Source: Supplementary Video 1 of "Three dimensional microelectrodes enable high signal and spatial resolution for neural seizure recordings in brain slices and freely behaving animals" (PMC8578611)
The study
The authors build arrays of upright gold wire electrodes, insulated with SU-8 except at the tip, and test them in mouse brain slices and, on a flexible base, in rat motor cortex.

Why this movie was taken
It accompanies the in vitro slice recordings. An acute coronal slice containing the hippocampus (400 µm thick, wild-type C3HeB/FeJ mouse, postnatal day 35) lies on an 8 × 8 layout array, bathed in artificial cerebrospinal fluid meant to trigger activity (no magnesium or 8.5 mM potassium; which one is not stated for this movie). The background appears to be a photograph of the slice; dark dots are electrodes, 500 µm apart, and dark lines their wiring. Each blue trace appears to be the voltage at the electrode beside it. Small numbers (such as 11, 18, 88) appear to be array positions. No fluorescent marker is used. Brain regions are not labelled, and no clock or voltage scale is visible in the two frames checked. The view is closer in the last frame, which is darkened, probably a fade-out.

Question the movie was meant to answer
At which electrodes does electrical activity appear, and how does its location change over time, if at all?

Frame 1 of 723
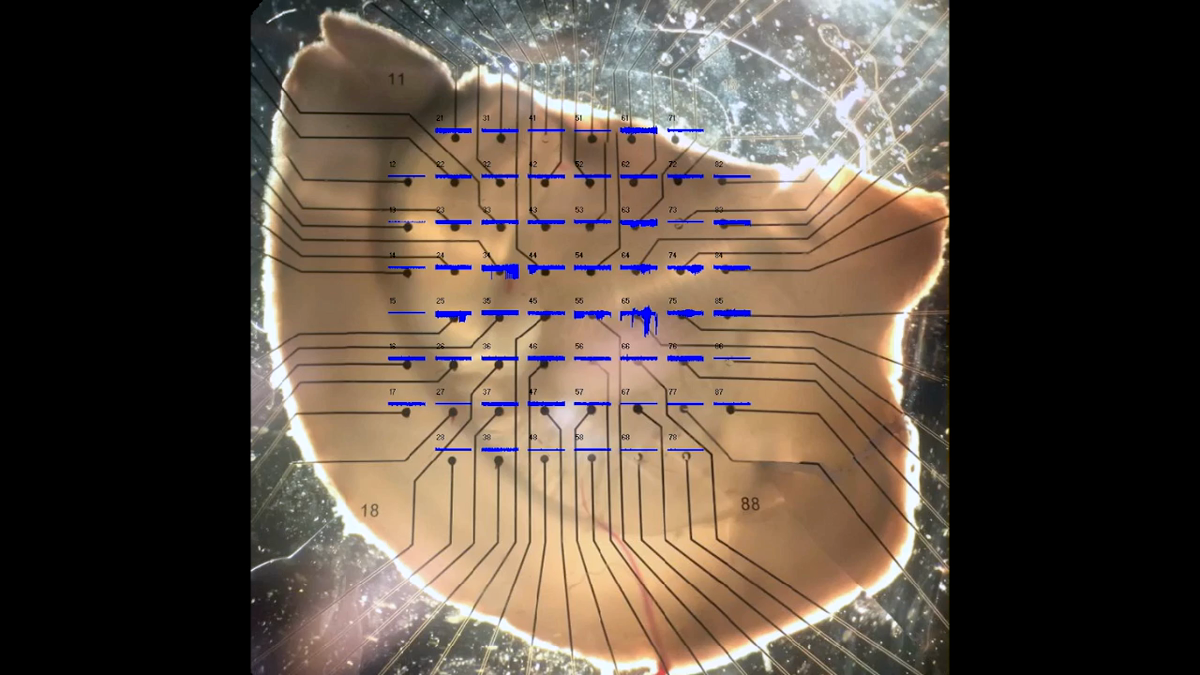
This is a living circuit cut from a mouse brain: the hippocampus with surrounding tissue, its cells kept alive by artificial cerebrospinal fluid. In hippocampal slices generally, CA3 pyramidal neurons excite one another through recurrent axons and drive CA1 through the Schaffer collaterals, while interneurons restrain them. Removing magnesium unblocks NMDA receptors; raising potassium depolarizes neurons. Either can tip this network into synchronous bursts, which in low-magnesium mouse slices start in CA3, or in entorhinal cortex when that is attached (PMC3960561). Each electrode senses the summed extracellular currents of nearby cells, so the array can show where bursts arise and whether they spread. The dark curved band beside the leftmost electrodes is probably myelinated white matter, which scatters transmitted light, with cortex outside it and hippocampus within, though regions are unlabelled.

The network is already active, but only in places, and the traces hold some history that can be lined up if they share a time axis. Neurons near electrode 65 give the largest burst, and its neighbours 64, 75 and 55 are active at nearly the same moment, with 74 and a short run at 25 peaking slightly later. This fits local synchrony around 65. Cells near 34, about 1.6 mm away, build up a dense run of mostly downward deflections as that burst runs, and still fire at the newest end; 65 is starting another, smaller discharge. Activity at 44 and part of that at 63 came earlier. If downward means negative, these fit inward synaptic current or synchronized firing. Most other sites show only a steady baseline, so nearby neurons are quiet or poorly coupled to the tip.

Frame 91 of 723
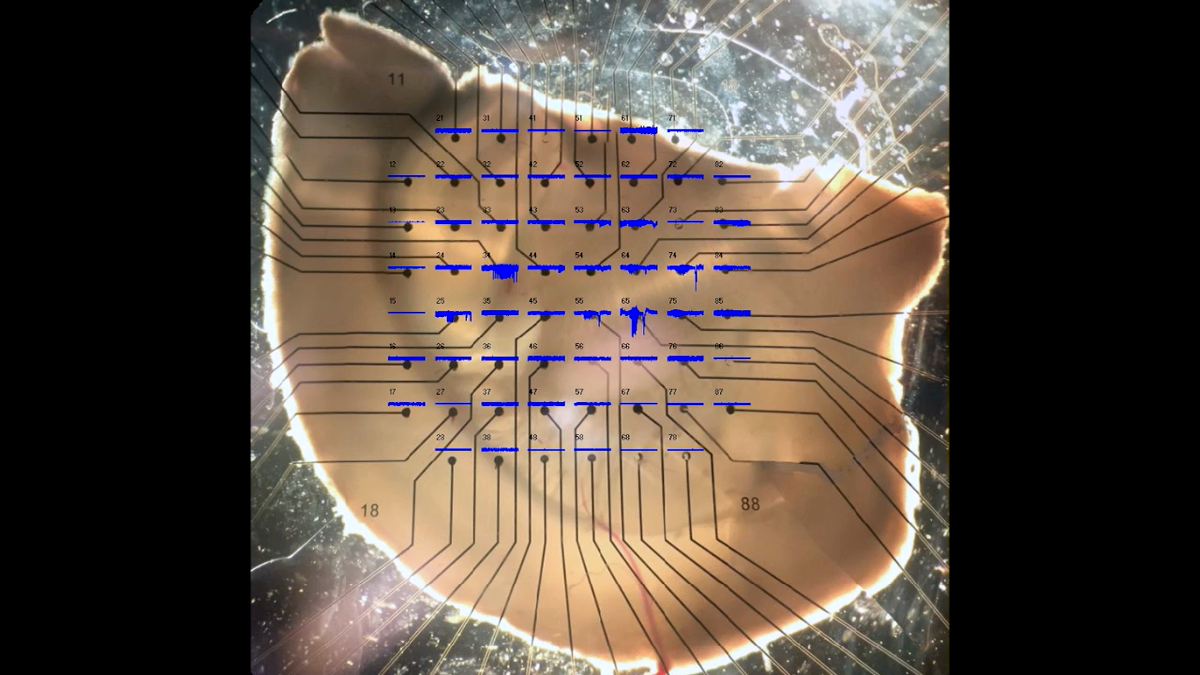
Activity now spreads from one patch to its neighbours in steps, rather than the whole slice discharging as one. The traces scroll, with newest activity at their right ends, so the huge burst near electrode 65 is an old one. Its neurons then completed the smaller discharge that was starting in the first view and swung above baseline before settling. Cells near 64 and 55, each 0.5 mm away, dipped about a twentieth of a window later, 53, 54 and then 74 followed within about a sixth of a window, 74 with a sharp spike, and 44 and 63, about 1 mm away, came last, after about a quarter or more.

The delay broadly grows with distance from 65, which fits synaptic spread through neighbouring cells, although 53 is early for its distance, the late dips are small, and one occurrence cannot exclude a shared input. Neighbours 66 and 75 gave no clear response, so any spread was one-sided and incomplete. The decline at 65 probably reflects inhibition, potassium currents or depleted transmitter outlasting excitation.

Near 34, cells fired densely throughout and added a few larger spikes near the end, while 25, silent since its short run, began a few small deflections. Most other sites stayed quiet.

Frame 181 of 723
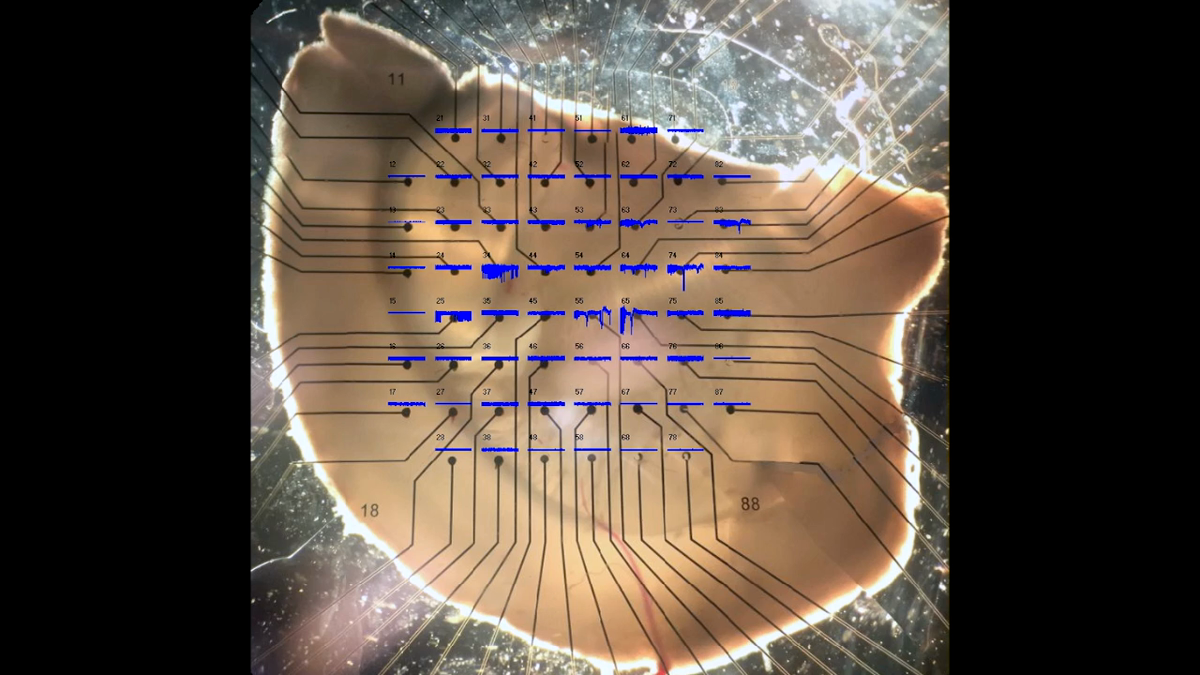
Several separated groups of neurons discharge almost together, a different pattern from the stepwise spread just before. Cells near 64, 53, 83 and 55 all fire within less than a tenth of a window, although 83 and 55 lie 1.8 mm apart. The discharge at 55 is the largest, a cluster of sharp dips deeper than its earlier one, followed by an upward swing; 83 gives a brief dip and 53 and 64 only small ones. The slower dip at 63 came earlier, as the end of the previous sequence. Cells near 74 add a small dip afterwards.

The neurons at 65 did not join, so this event was not led by them. Near coincidence over that distance suggests a shared input or an unseen source between the tips, rather than slow cell-to-cell spread from one visible site.

On the far side, cells near 25 resumed after their silent gap and now give almost continuous deflections of similar depth, as a steadily firing cell or small group might, although a recording step could also look like this. As that run began, firing at 34 paused briefly and then returned as sparser, smaller spikes. Inhibition between the two patches could do this, as could falling drive or adaptation at 34.

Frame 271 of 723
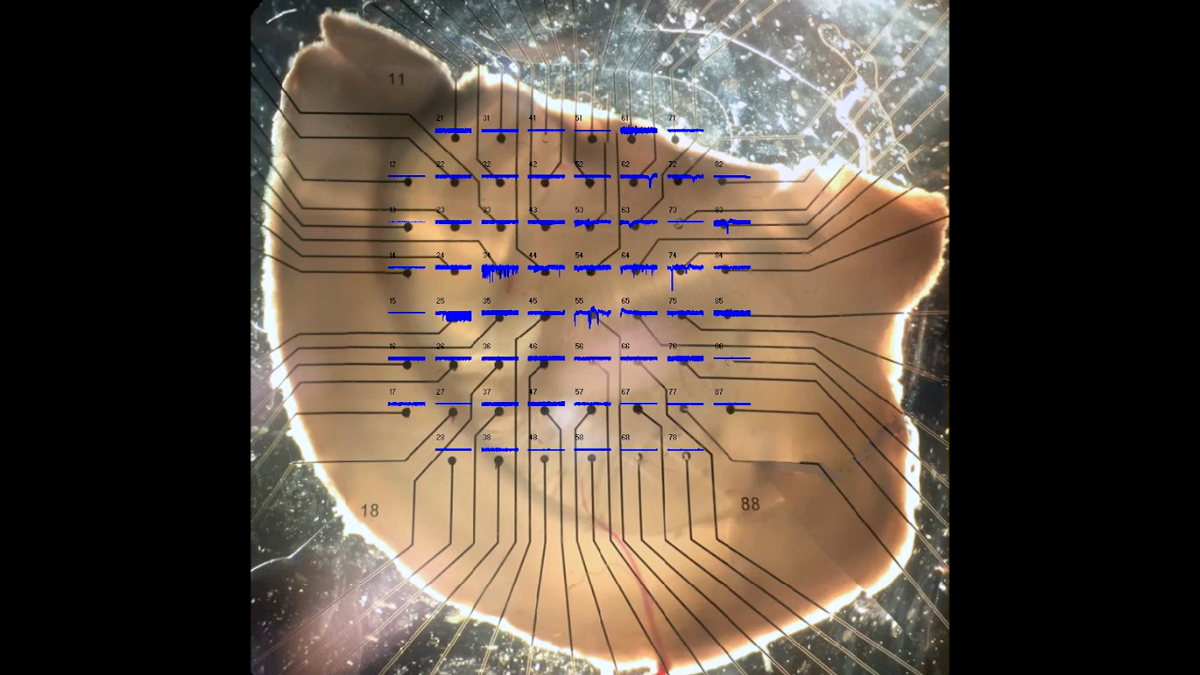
Activity has now reached tissue that was silent until now: neurons near 72 and then 62 discharged for the first time. Each gave a brief downward deflection followed by return to near baseline, 72 ahead of its larger neighbour 0.5 mm away by about 7% of a window. That lag and similar shape suggest a local burst passing through connected cells, although common input arriving at both sites could do the same.

Cells near 55 gave one more, smaller dip shortly before 72 and then settled toward baseline. At 1.6 to 1.8 mm from 62 and 72, they may have contributed drive, but no site between them shows a matching step, so the order may be chance. The neurons at 65 have stayed quiet since their last discharge, and 64 gave only small dips.

Near 34, the firing consists of separate downward spikes that shrink as they continue, supporting the idea of falling drive or adaptation, while 44 added one small late spike. The signal at 25 continues with nearly constant depth, so regular local firing and a recording artefact both remain possible.

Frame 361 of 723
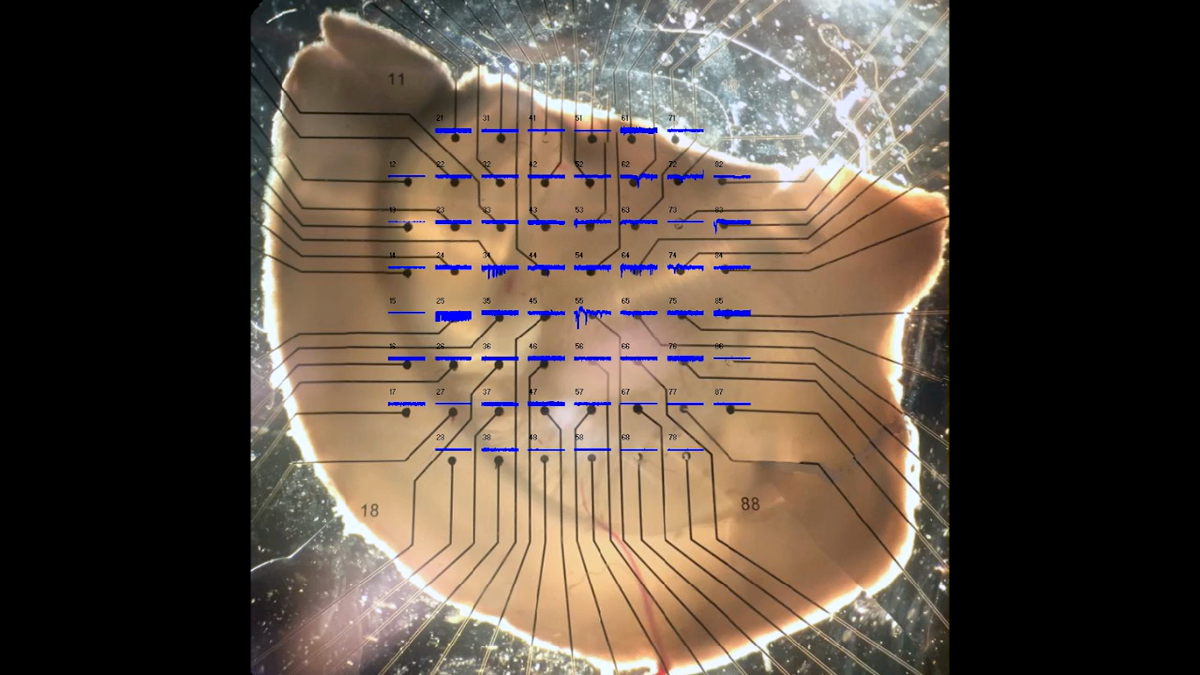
The network has entered a lull: no site produced a new burst as large as the earlier ones at 65 and 74, both of which have now passed out of the displayed window. The brief discharges at 62 and 72 are the same events, now older, and neither site repeated them clearly. A tiny upward flick at the newest end of 72 is too slight to call a burst.

The clearest change is near 34, where the separate spikes have given way to a nearly flat baseline. Long firing that thins and then stops fits accumulating potassium currents, synaptic depression or fading excitatory drive, though extracellular traces cannot separate these.

Not all activity ceased. Cells near 64 still gave small downward deflections, and those near 55 only minor fluctuations. The band at 25 now fills its window at almost constant depth even as 34, about 0.7 mm away, goes quiet, so it is probably independent of that population, or a recording artefact.

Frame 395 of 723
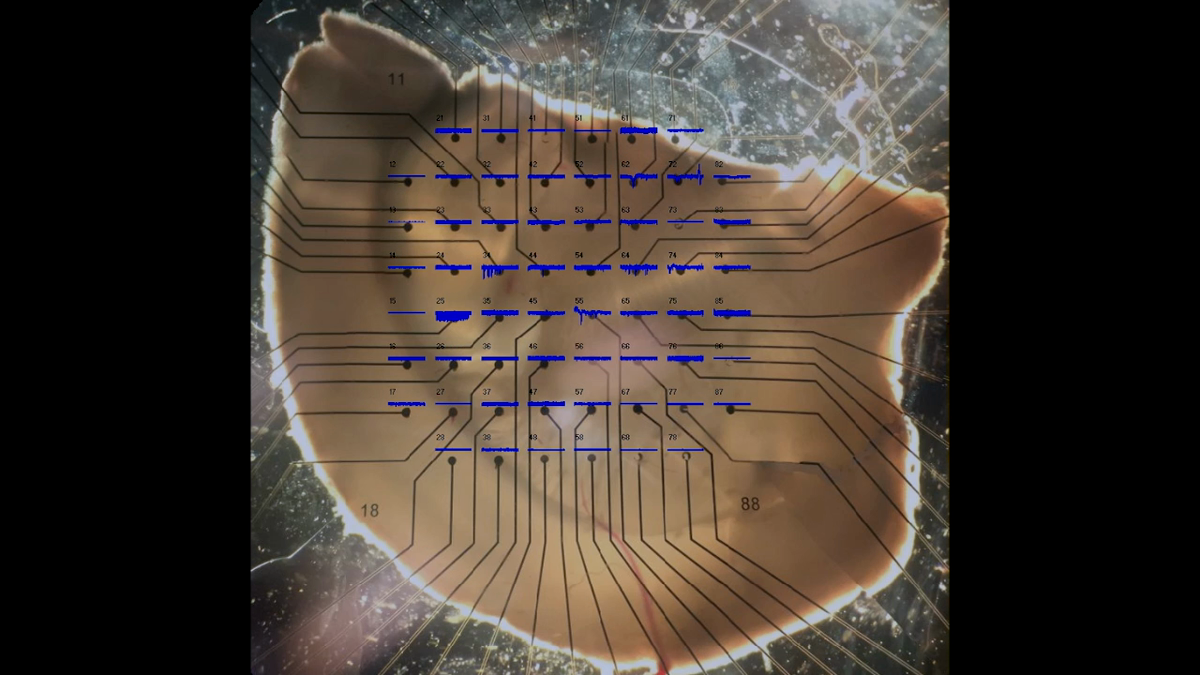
Neurons near 72 broke the lull with a new, brief discharge, while those near 25 began to run down. The upward flick I called too slight was the start of the event at 72: it grew into a narrow biphasic deflection, first upward and then downward by a little less, and fell back to baseline.

The earlier discharge at 72 was slower, only downward, and was followed by 62. This time 62 shows no clear partner, so activity at 72 does not reliably recruit its neighbour. The different shape probably means different cells, or current leaving rather than entering near the tip at first, though a single-electrode artefact remains possible.

At 25, the long run of nearly constant depth now shrinks toward baseline at its newest end. A gradual decline is easier to explain by tiring cells, fading drive or fewer cells firing together than by a fixed recording artefact. Cells near 34 have not resumed firing, and this pause is already longer than the earlier one, when 25 started. The slice dims in the newest view together with its surroundings, which fits a video fade rather than an optical change in the tissue.

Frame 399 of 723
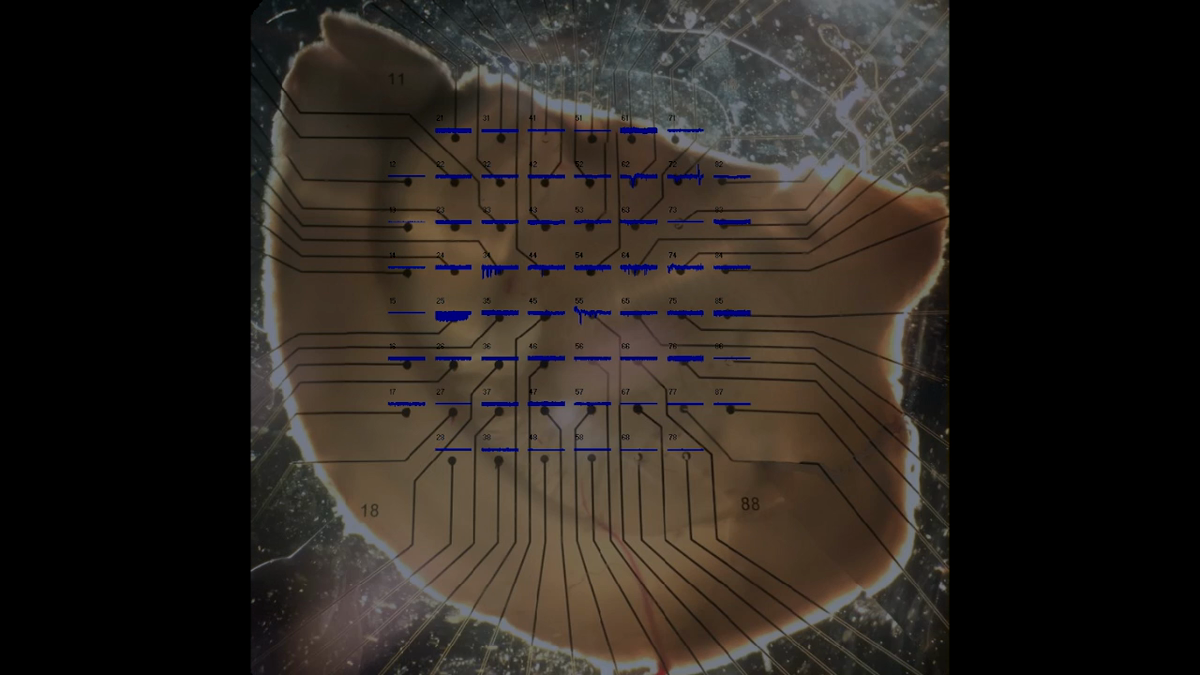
The network shows no new discharge over these few frames. The traces moved on by only about 2% of a window, as expected at their usual pace, so this short step adds just a sliver of new recording. That sliver is flat near 72 after its burst, flat near 62, and flat near 34, whose pause therefore lengthens slightly. At 25 the newest signal stays close to baseline, so the run there may be ending.

The picture darkens equally over tissue and bath, confirming a video fade. The slice image behind the traces also does not change apart from this, as expected of a still photograph, so it could not show the changes in light transmission that cell swelling produces in living slices.

Up to this point, the movie supports brief local discharges that shift among patches, one of them followed by its neighbours in order of rough distance, with no wave crossing the whole slice.

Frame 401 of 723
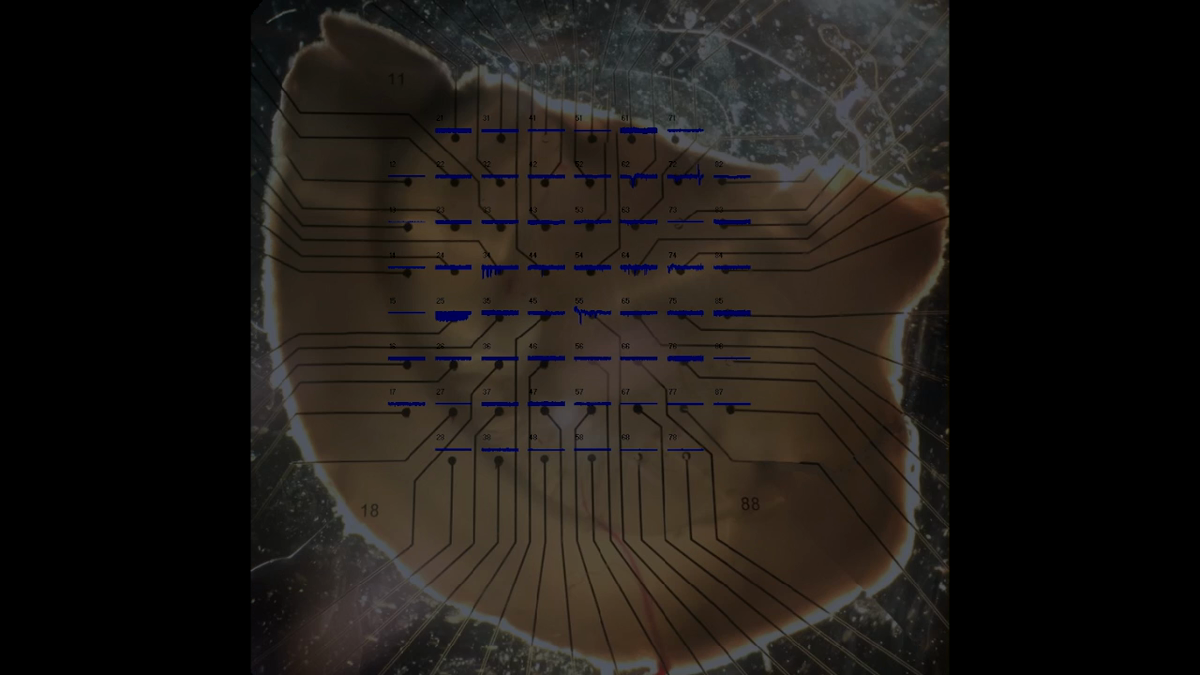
The neurons show no new discharge in this interval, and two frames are too few to say whether the network is resting or firing. The last burst near 72, the older dips at 55, 62 and 64, and the final spikes near 34 keep their places in their traces. At the usual scrolling pace they would have moved by less than one step, so this does not show that the recording stopped.

Tissue and bath dim evenly with the fade. The reading stays as before: small groups of neurons discharge briefly at different places and times, probably through local circuits with weak links, with no slice-wide wave seen.

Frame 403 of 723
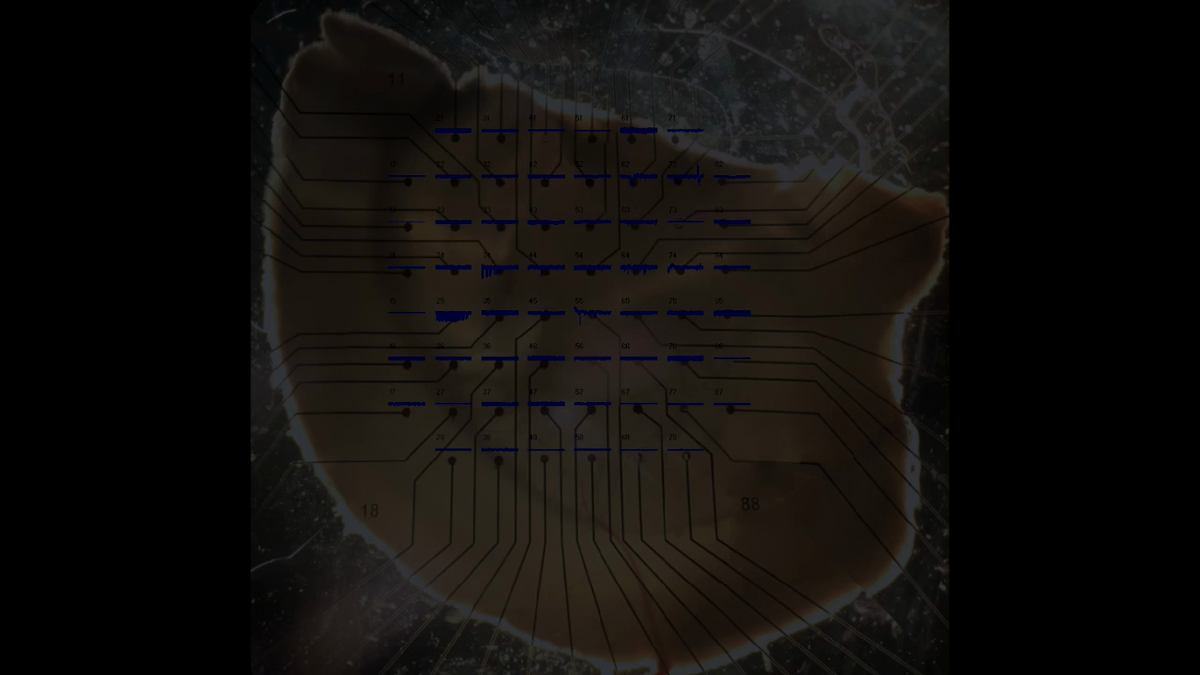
The neurons show no new discharge here. The traces have moved on by at most one small step, so this interval adds almost no evidence about whether the cells near 72, 34 or 25 are recovering or firing again. Tissue and bath dim together as the fade continues.

One caution about the silent sites can be added. Baseline thickness differs between electrodes: 61, 76 and 85 carry broad bands without distinct bursts, while 15, 73 and 86 are thin lines. Broad bands may contain unresolved small spikes or simply electrode noise. The thin lines have a plainer reason: no dark tip is seen at 15, and 73 and 86 appear as open rings, as 41, 68 and 78 do, so these positions probably lack a working tip in the tissue. Some of the apparent patchiness therefore comes from uneven detection, although the changing activity at 34, 55, 65 and 72 still points to local groups discharging at different times.

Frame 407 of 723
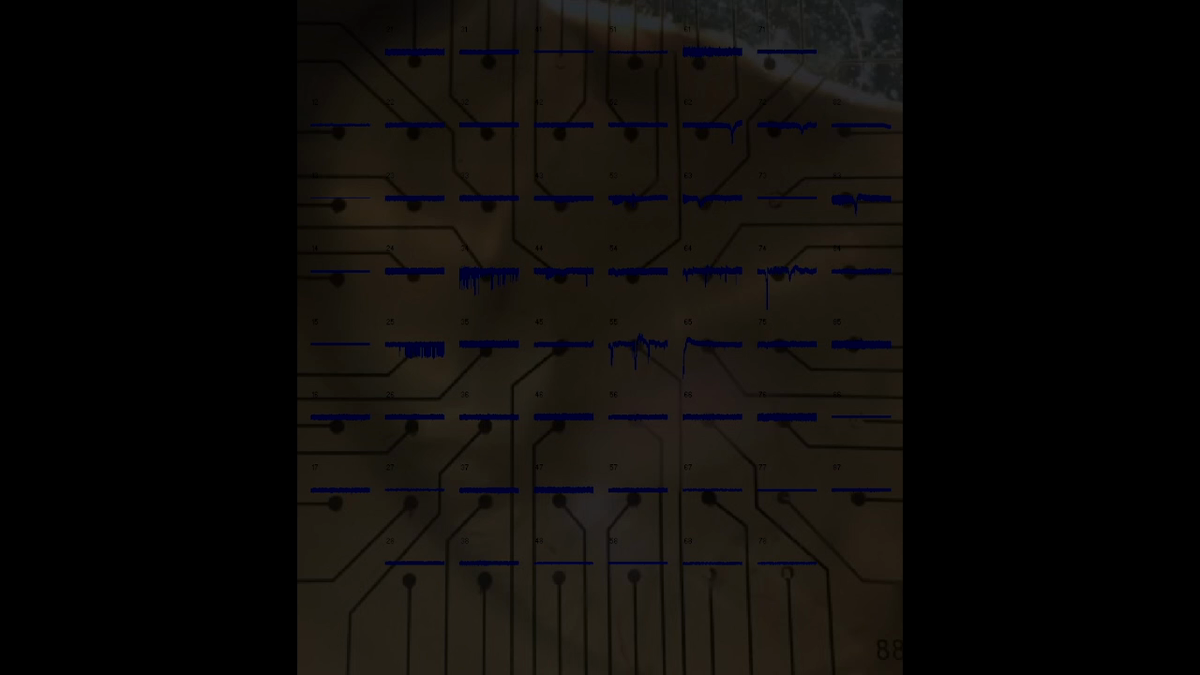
The neurons have probably not started a second round of activity: this closer view appears to replay the recording. The deflections at 65, 74, 83, 55, 72 and 62 return with the shapes and order already described, so they should not be counted as recurrences. The fade was a transition between views, and dense firing near 34 here does not mean those cells recovered.

The closer view sets the order within one window. Neurons near 65 are recovering from their later discharge as 64 and 55 make their first dips; 74, then 44 and 63 follow. Up to here the order runs broadly outward from 65, which fits local spread through connected cells. Next 64, 83, 53 and 55 discharge close together, with 55 reaching its deepest point last, and finally 72 precedes 62. These later events are not a continuation of one outward front, so probably several local groups, sometimes sharing input, take part rather than one travelling wave.

Near 25, the former solid band resolves into separate downward deflections that start sparsely and become frequent, making repetitive local firing more plausible, though their similar depth still leaves an artefact possible. At 34, the spikes differ more in size, so several cells or varying synchrony may contribute.

